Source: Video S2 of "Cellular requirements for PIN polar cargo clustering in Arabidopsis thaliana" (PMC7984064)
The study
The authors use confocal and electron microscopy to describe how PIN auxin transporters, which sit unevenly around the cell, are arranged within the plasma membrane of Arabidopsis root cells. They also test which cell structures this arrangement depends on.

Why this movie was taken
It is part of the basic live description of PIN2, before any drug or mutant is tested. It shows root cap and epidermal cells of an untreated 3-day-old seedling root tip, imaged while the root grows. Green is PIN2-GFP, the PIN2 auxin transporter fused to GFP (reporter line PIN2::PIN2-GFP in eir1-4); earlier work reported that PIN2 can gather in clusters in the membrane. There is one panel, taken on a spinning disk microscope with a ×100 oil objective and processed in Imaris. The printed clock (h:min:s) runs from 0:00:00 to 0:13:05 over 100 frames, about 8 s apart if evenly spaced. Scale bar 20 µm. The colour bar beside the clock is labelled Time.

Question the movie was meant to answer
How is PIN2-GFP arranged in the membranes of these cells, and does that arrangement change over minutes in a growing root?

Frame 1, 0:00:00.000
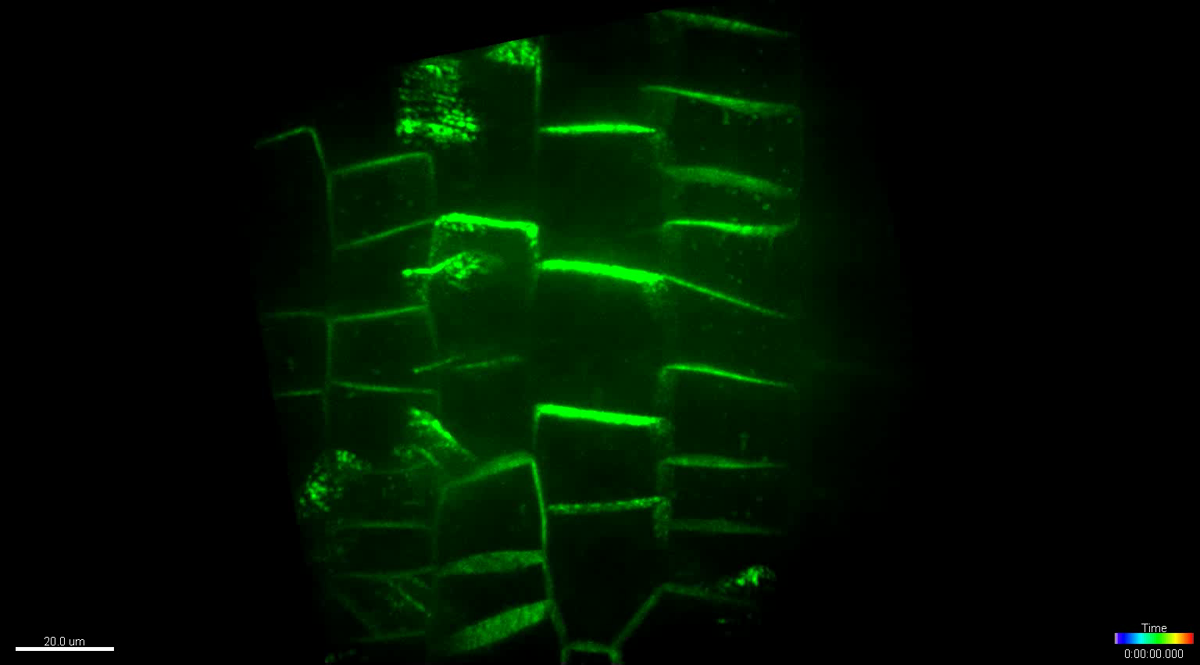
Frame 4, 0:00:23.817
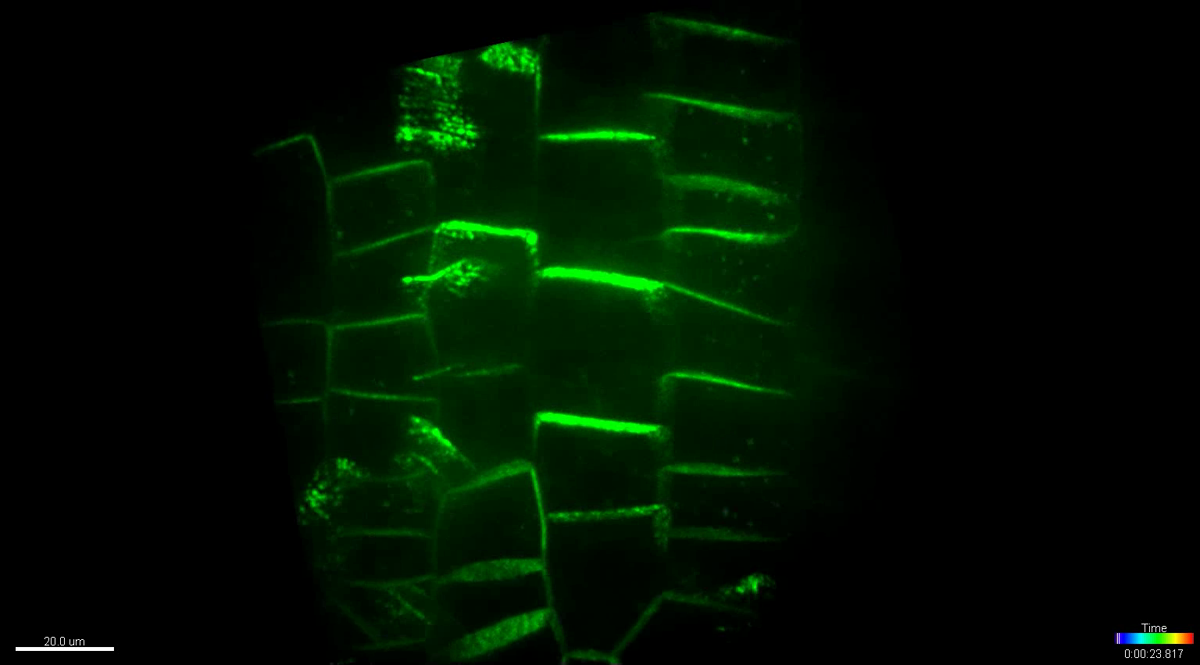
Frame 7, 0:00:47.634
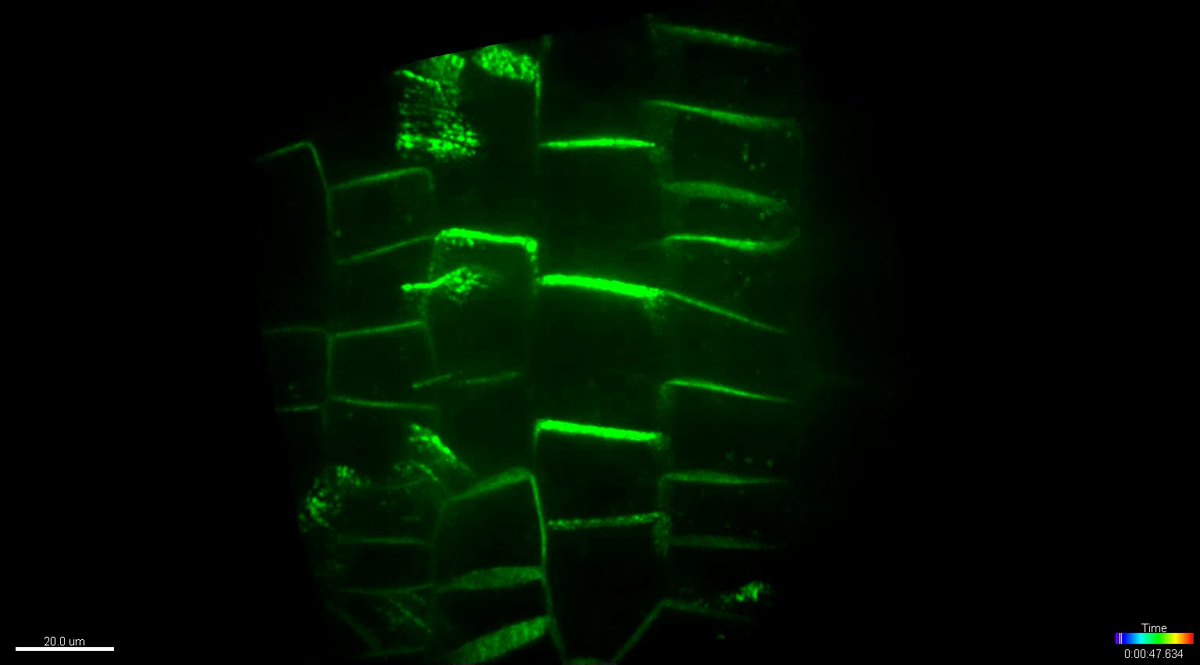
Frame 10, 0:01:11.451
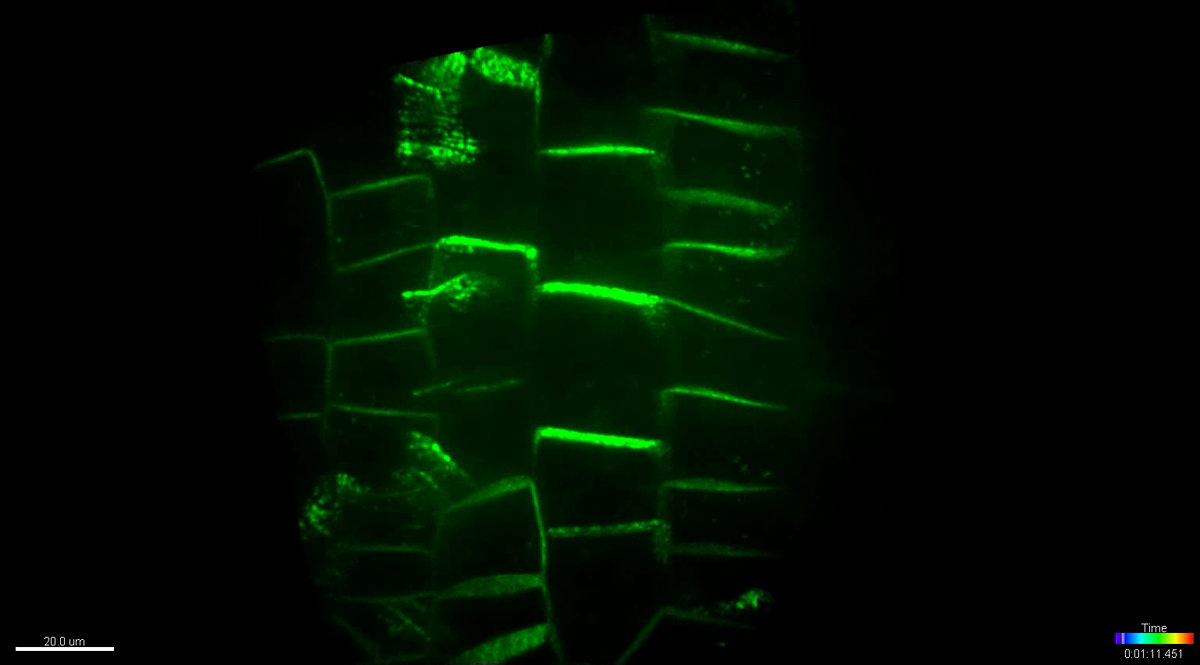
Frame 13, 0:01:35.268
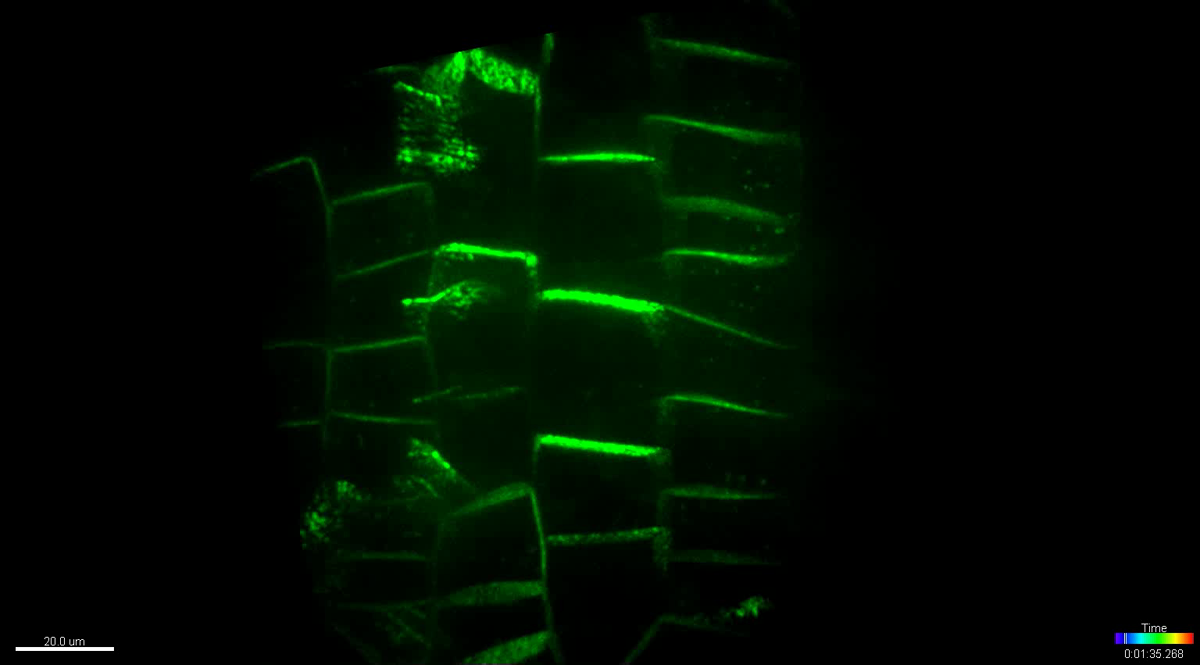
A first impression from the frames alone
PIN2 on side walls appears biased to one file boundary. Seen: several cells carry PIN2 some way down this boundary. They are the side below the netted face, the side below the corner spot, the side of a tipward cell, and the near side of the fully exposed central-file cell (from about frame 43). A further clustered patch enters on the same line from about frame 83. The opposite side of the exposed central-file cell, facing the outer file, is nearly empty. The bias is not absolute, because the beaded tipward face of the central file turns down a little at its outer-file corner. Inference: PIN2 could have a lateral asymmetry along one boundary, which would bias auxin flow sideways as well as shootward. A wall standing perpendicular to the focal plane would also look brighter than a tilted one. The notes describe these sides one at a time and not as a shared boundary.

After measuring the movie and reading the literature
No consistent PIN2 bias to one side
The auxin transporter PIN2 spills from the shootward end of root-tip cells down their side walls, but only three of six measurable cells clearly had more on the suspected boundary between two cell files, two had clearly less, and the angle from which a wall is viewed strongly changes how much it seems to carry.

The tests that would settle this cannot be run here: there is no membrane marker, no depth data and no second view of this root. What can be counted does not show a shared bias. Of six cells with both side walls measurable, three carry more PIN2 on the suspected boundary by both peak and integrated signal, two carry less by both, and one depends on the measure.

PIN2 sits mainly on the shootward end wall of these cells. It also runs down side walls, as the first reader saw. It starts at shootward corners and fades: 1048, 561, 312, 210, 155, 61 per 2 µm in one face-on-file cell, and 1325, 815, 418, 223, 118 on the opposite boundary beside a central-file cell. Corner continuity suggests that cells of both files contribute to the line (inference).

The evidence for a bias is not empty. Both measurable face-on-file cells favour the line: about 1.9 fold by peak and 1.5 fold integrated in one, about 6 and 2.5 fold in the other. The exposed central cell does too, with peak 80 against 19 and integrated 552 against 295, although its far wall is not empty. By peak alone it is four of six. Against it, the next two central cells reverse in both measures, with ratios of 0.41 and 0.28, and 0.40 and 0.29. The following one splits, 1.66 by peak and 0.69 integrated. Along one of these cells the line is nearly blank.

Viewing angle matters. In Video S1, turning one frozen volume raised a shared wall from 386 to 1010 integrated units and from 4 to 19 px wide, with little change in peak. The nonpolar PIP2a-GFP in Fig. 1a shows the same pair of thin bright and broad faint side walls. Black clipping removes faint bands as the movie bleaches. Yet tilt alone does not readily make peak and integrated signal differ in the same direction, as they do in several cells. I first took the bias to be mostly a viewing artefact and have withdrawn that.

The paper already reports the general pattern: a PIN2 gradient down the lateral sides, with two lateral sides counted separately and about equal by eye. Fig. 4 averages apical-to-lateral ratios without a left/right split, and Fig. S1 does not compare sides. None is tied to neighbouring files.

My reading (about 75%) is that known gradient plus uncoordinated left/right differences between cells, with geometry adding to the impression. A coordinated bias is about 7% likely. Cause, cell ownership and any effect on auxin flow are untested, and the claim reaches no further than six cells in one root.

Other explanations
(1) Coordinated lateral bias toward B: about 7%. For: C0, F1, F2, and C3 by peak. Against: C1, C2, and C3 integrated. If membrane side sets efflux, F right sides and C left sides would oppose each other across B (inference).
(2) Viewing geometry and display clipping alone: about 15%. For; thin/broad pair in nonpolar PIP2a-GFP (Fig. 1a); clipping. It could cover F1 and C3 in size. Against: C0, F2, C1 and C2 differ in the same direction in both measures, which tilt alone does not readily give.
(3) Neighbour membrane counted as the cell's own (shared walls, no marker): about 3% as sole cause, likely a contributor.
(4) Hair/non-hair file difference: changes whole-file level (PMC4513926), does not predict one side of a cell; file identity unknown. Not sole cause.
(5) Drift, focus or repeated frames creating the signal: under 1%; present in frame 1, drift smooth.

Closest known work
Nearest, opened: PMC7984064 (source). Same: PIN2 gradient down lateral sides, L1 and L2 about equal. Different: no comparison of left and right within a cell by neighbouring file. Left as new: only unequal side walls in single cells (5 of 6 here, directions mixed), untested for cause.
PMC4513926 (opened, passages): PIN2 abundance differs between hair and non-hair files; whole-cell comparison, not two sides of a cell in what I read.
PMC6628292 (opened, passages): apical PIN2 polarity forms without an intact cytoskeleton; no left/right result in what I read.
PMC8112251 (opened, abstract and introduction): MAB4/MEL proteins and kinases limit lateral escape of PINs; no left/right result in what I read.
PMC6892858 (abstract only): lateral PIN2 gradient in gravistimulated roots, a different meaning.
Seven searches showed no report of a one-boundary PIN2 bias in titles and abstract openings.

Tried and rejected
- My first reading, that the bias is mostly a viewing artefact: withdrawn. C0, F2, C1 and C2 differ in the same direction in both measures.
- A check integrated ratio for C0: rejected (end wall in the background window). C0 in a check is probably inflated.
- My earlier caution that F2's windows were mismatched: replaced by a matched-distance test, which kept the sign.
- Peak alone or integrated alone: neither is tilt-proof.
- F0 (one side visible), C4 left (shared line with F2): not counted.
- Late frames for C1-C3: not used because of clipping.
- A tilt correction against PIP2a-GFP could not be calculated: figures are viewable but not available as pixel data (a check listing). Fig. 1a is a visual comparison only.
- The first plotting script failed on an import and was rerun.

